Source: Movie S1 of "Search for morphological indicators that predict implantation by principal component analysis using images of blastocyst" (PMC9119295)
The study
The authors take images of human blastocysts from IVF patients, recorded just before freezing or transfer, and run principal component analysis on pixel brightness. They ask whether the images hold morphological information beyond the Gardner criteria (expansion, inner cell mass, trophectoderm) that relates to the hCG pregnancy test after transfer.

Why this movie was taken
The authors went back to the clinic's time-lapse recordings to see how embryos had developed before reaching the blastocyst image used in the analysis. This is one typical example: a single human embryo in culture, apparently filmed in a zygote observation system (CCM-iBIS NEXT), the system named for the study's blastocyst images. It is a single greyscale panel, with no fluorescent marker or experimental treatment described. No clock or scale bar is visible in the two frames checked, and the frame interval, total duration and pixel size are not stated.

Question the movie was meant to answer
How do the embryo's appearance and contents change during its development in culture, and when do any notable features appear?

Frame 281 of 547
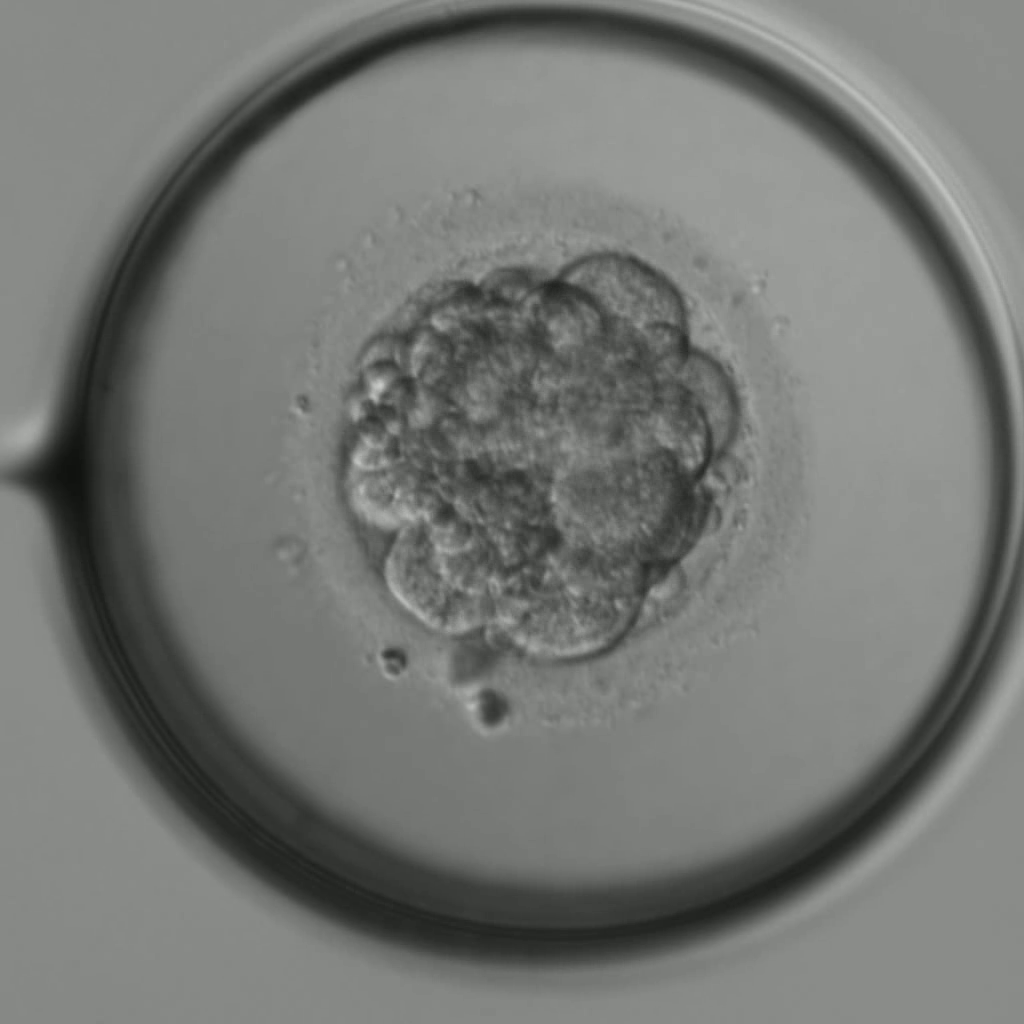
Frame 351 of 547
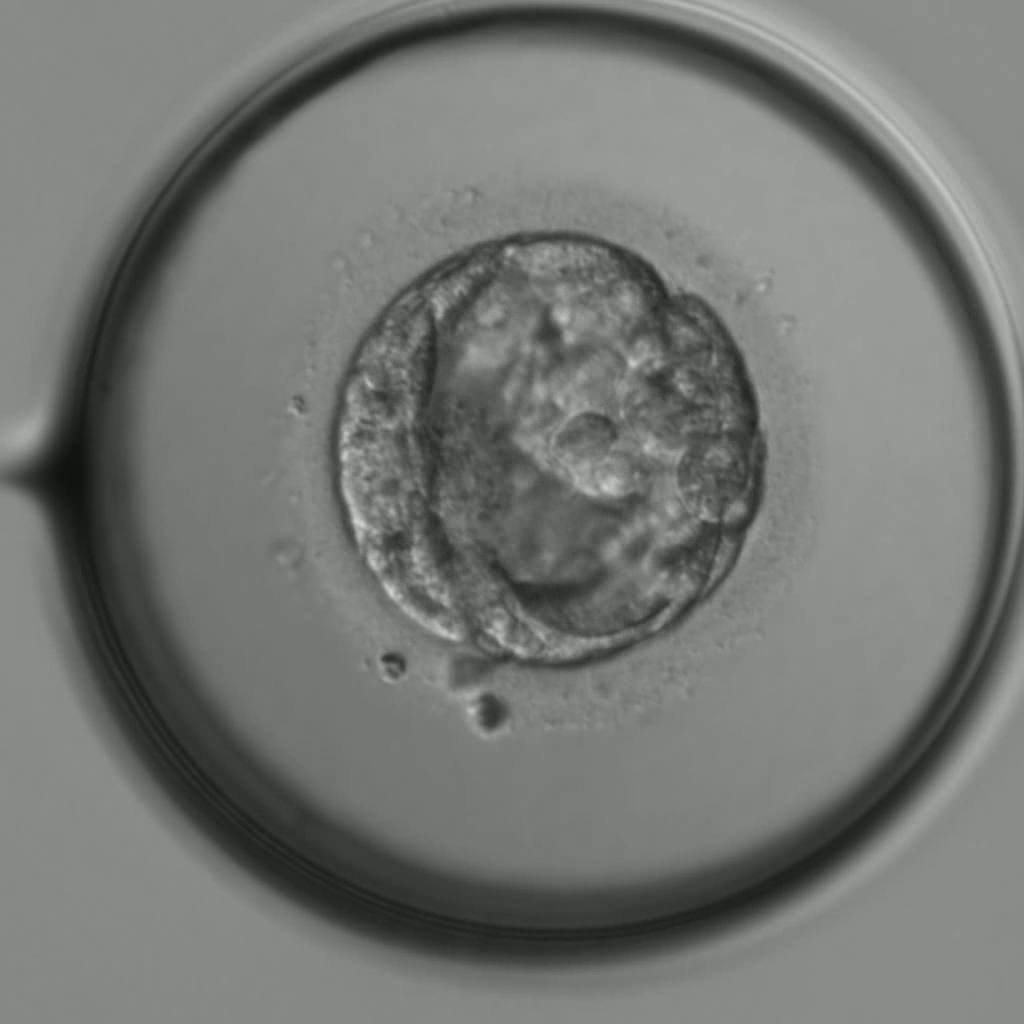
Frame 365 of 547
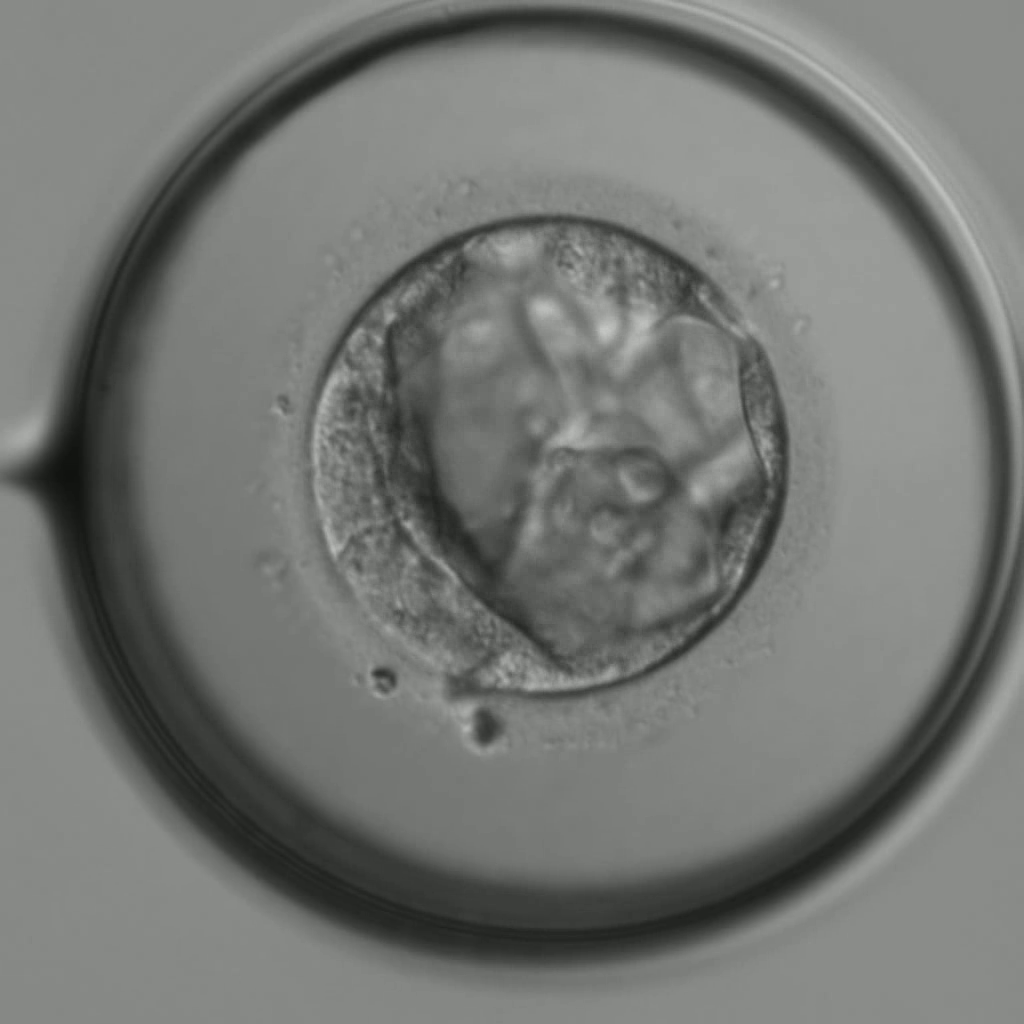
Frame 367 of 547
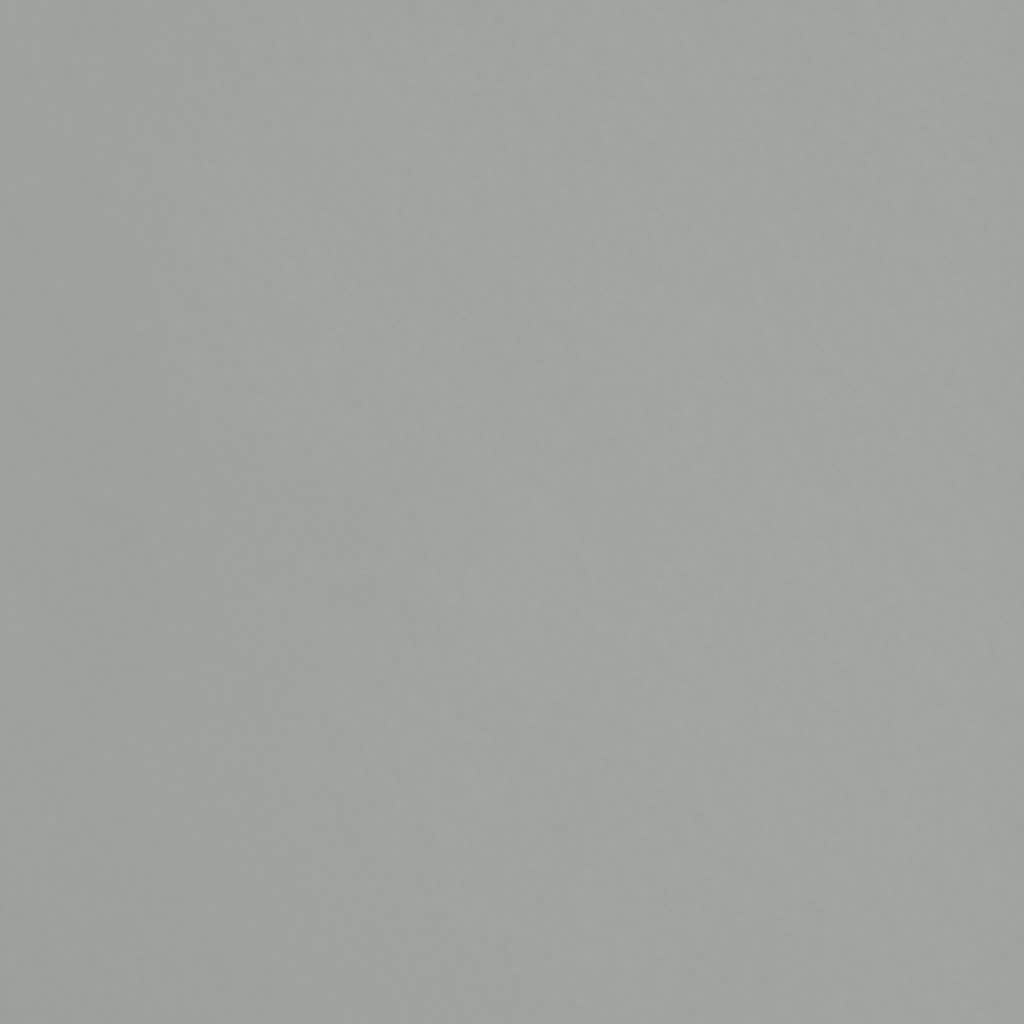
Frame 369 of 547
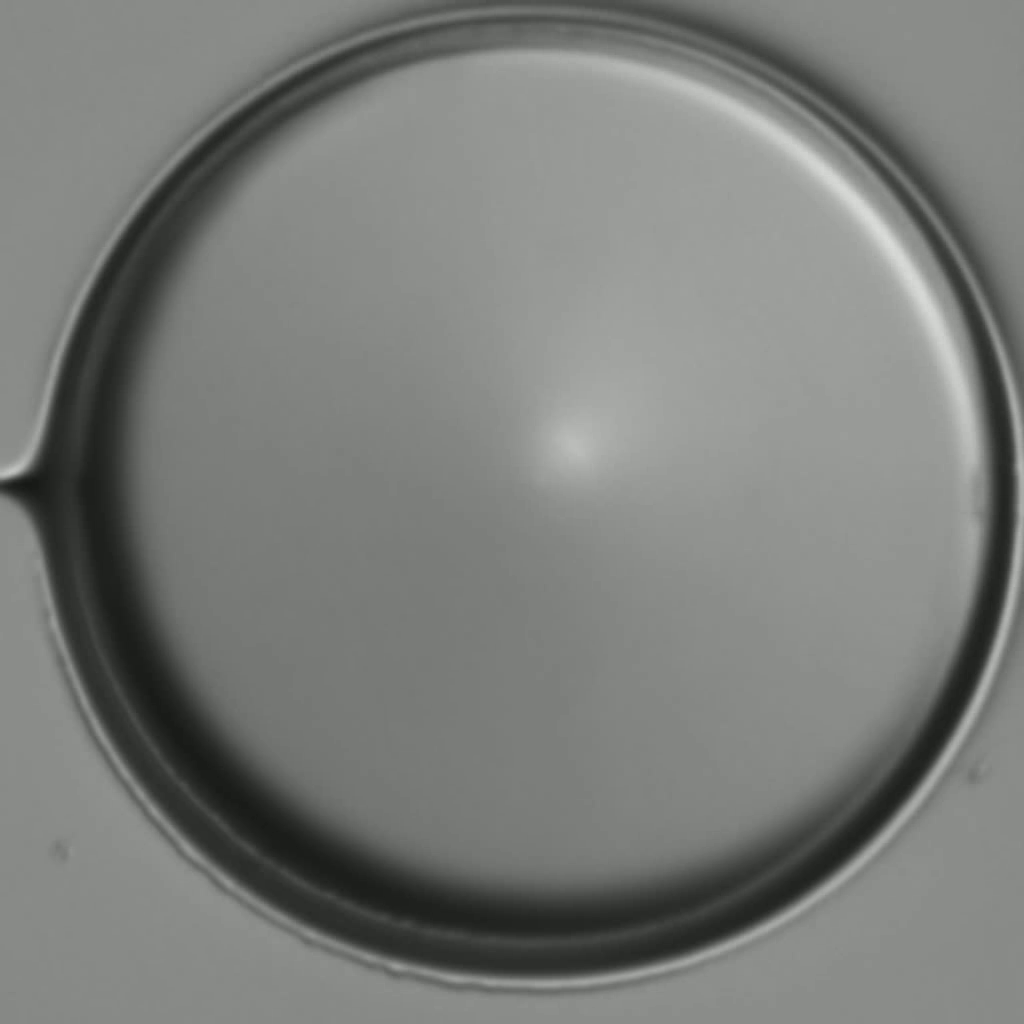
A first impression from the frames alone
Compaction visibly reverses just before the blastocoel opens. Seen: at frame 297 blastomere borders are lost in one broad smooth mass. By frame 313 many rounded, separately outlined cells are back around the edge and inside it, and by frame 328 dark clefts and clear spaces fill the interior. Known: human morulae can loosen contacts, cells round up for mitosis, and cavitation starts from small spaces between cells. Inference: the return of cell outlines may be a near-synchronous division round, true decompaction, or early fluid forcing contacts apart. The last would make the apparent decompaction the first step of cavitation. The background does not describe it.

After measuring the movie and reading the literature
Cell outlines return just before cavity opens
In one fragmented human embryo, cells that had partly merged into a smooth mass show separate rounded outlines again about ten frames before a lasting fluid cavity can be measured; loosening of this kind is already reported in many human embryos, and its cause here is untested.

Before a human embryo opens its cavity, its cells flatten together and their borders fade. The first reader saw borders fade, return, and the cavity open. That order is in the pixels, once, in one embryo. Long border lines in the inner embryo fall from 0.027 of the area when uncompacted to 0.001 at frames 285-298 and reach 0.018 at 313-316. The rise holds in 8 of 9 analysis settings at 313-316 and 9 of 9 at 317-321. An earlier faint return from 299 depends on the threshold. Debris and well-wall sharpness do not change, which excludes a stage-focus shift but not rolling of the embryo.

Two corrections. The mass at 297 is only partly compacted, with cells and fragments outside it. And the change is not brief: borders do not fade again before the cavity.

The cause cannot be settled. Frame-to-frame change jumps from 9.0 to 14.2 at 310 and stays high for six frames. Division is the leading reading, at about even odds, but the evidence is thin. Only 1 of 3 regions followed frame by frame shows a candidate split, the upper right at 311-312; the lower two domes were already present at 301, and the lower-right cell only rounds. Motion bursts are not specific: of 11 others, 3 accompany a clear split (48, 137, 269), while four accompany cavity opening or change. A near-synchronous division round is therefore not shown. Loosening without division is the main rival.

The reader's idea that early fluid pushes contacts apart is weakened, not excluded. Lasting smooth area begins only at 322, about ten frames after clear borders. Against my reading, smooth area also rises at 313-316, exactly when borders return, at 3 of 3 thresholds; it stays close to the uncompacted control and is gone by 317-321. Spaces outside the focal plane would be missed.

The source paper uses the movie to show fragmentation and debris; Fig. S1 marks only fragments, and Figs 1-4 show no morula. PMC9883889 scored decompaction with re-compaction in 168 of 281 human morulae, 28.5% of them with further division. What is left here is one frame-by-frame example, without visible re-compaction before the cavity. Real, ordinary, and of untested cause.

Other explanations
(a) Loosening of contacts without division, about 30%. For: only 1 of 3 regions has a candidate split; faint borders may return from 299; PMC9883889 linked only 28.5% of decompacting embryos to division. Against: one candidate split and an abrupt onset.
(b) Early fluid forcing contacts apart, about 12%. For: the smooth fraction rises transiently at 313-316, just when borders return (3 of 3 thresholds), and bright slits appear at about 312-318. Against: the rise is within the control range and is gone at 317-321; lasting smooth area starts only at 322, about 10 frames after clear borders. Small or out-of-plane spaces are not excluded.
(c) Embryo rolling or cells moving through one focal plane, about 8%. For: single plane, peripheral cells shift. Against: stable debris and wall sharpness, borders low throughout 285-298, return at most settings. Stage sharpness cannot rule out rolling.

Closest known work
PMC9883889 (opened at passages). Same: human time-lapse; decompaction defined as independent blastomeres visible after an earlier compaction; 168 of 281 morulae (59.8%) had decompaction and re-compaction, 28.5% of those with further cell division; cause called unclear. Differs: that count requires re-compaction, whereas here borders stay visible up to the cavity. Left as new: only a frame-by-frame order of borders and lasting fluid in one embryo.
PMC10772106 (opened at passages): partial compaction follows abnormal early cleavage; no decompaction passage returned.
PMC6955590 (opened at passages): morula compaction scored by unclear cell borders; no decompaction passage returned.
PMC7571684 (opened at passages): fourth-division order and inner-cell fate.
PMC10656516 (not opened, abstract opening only): fluid opening microlumens at contacts, background to rival (b).

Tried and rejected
Texture-mask segmentation for solidity and edge roughness followed the zona, not the cells. Band-pass contrast alone gave only a modest dip at 287-297. The first ridge script failed and was rewritten. Division-interval argument dropped, because only 3 of 11 other bursts show a clear split. Whole-embryo cell counts were not attempted: fragments and one plane make them unreliable. Frame interval is unstated; about 16-17 min is an eye estimate from Fig. S1.

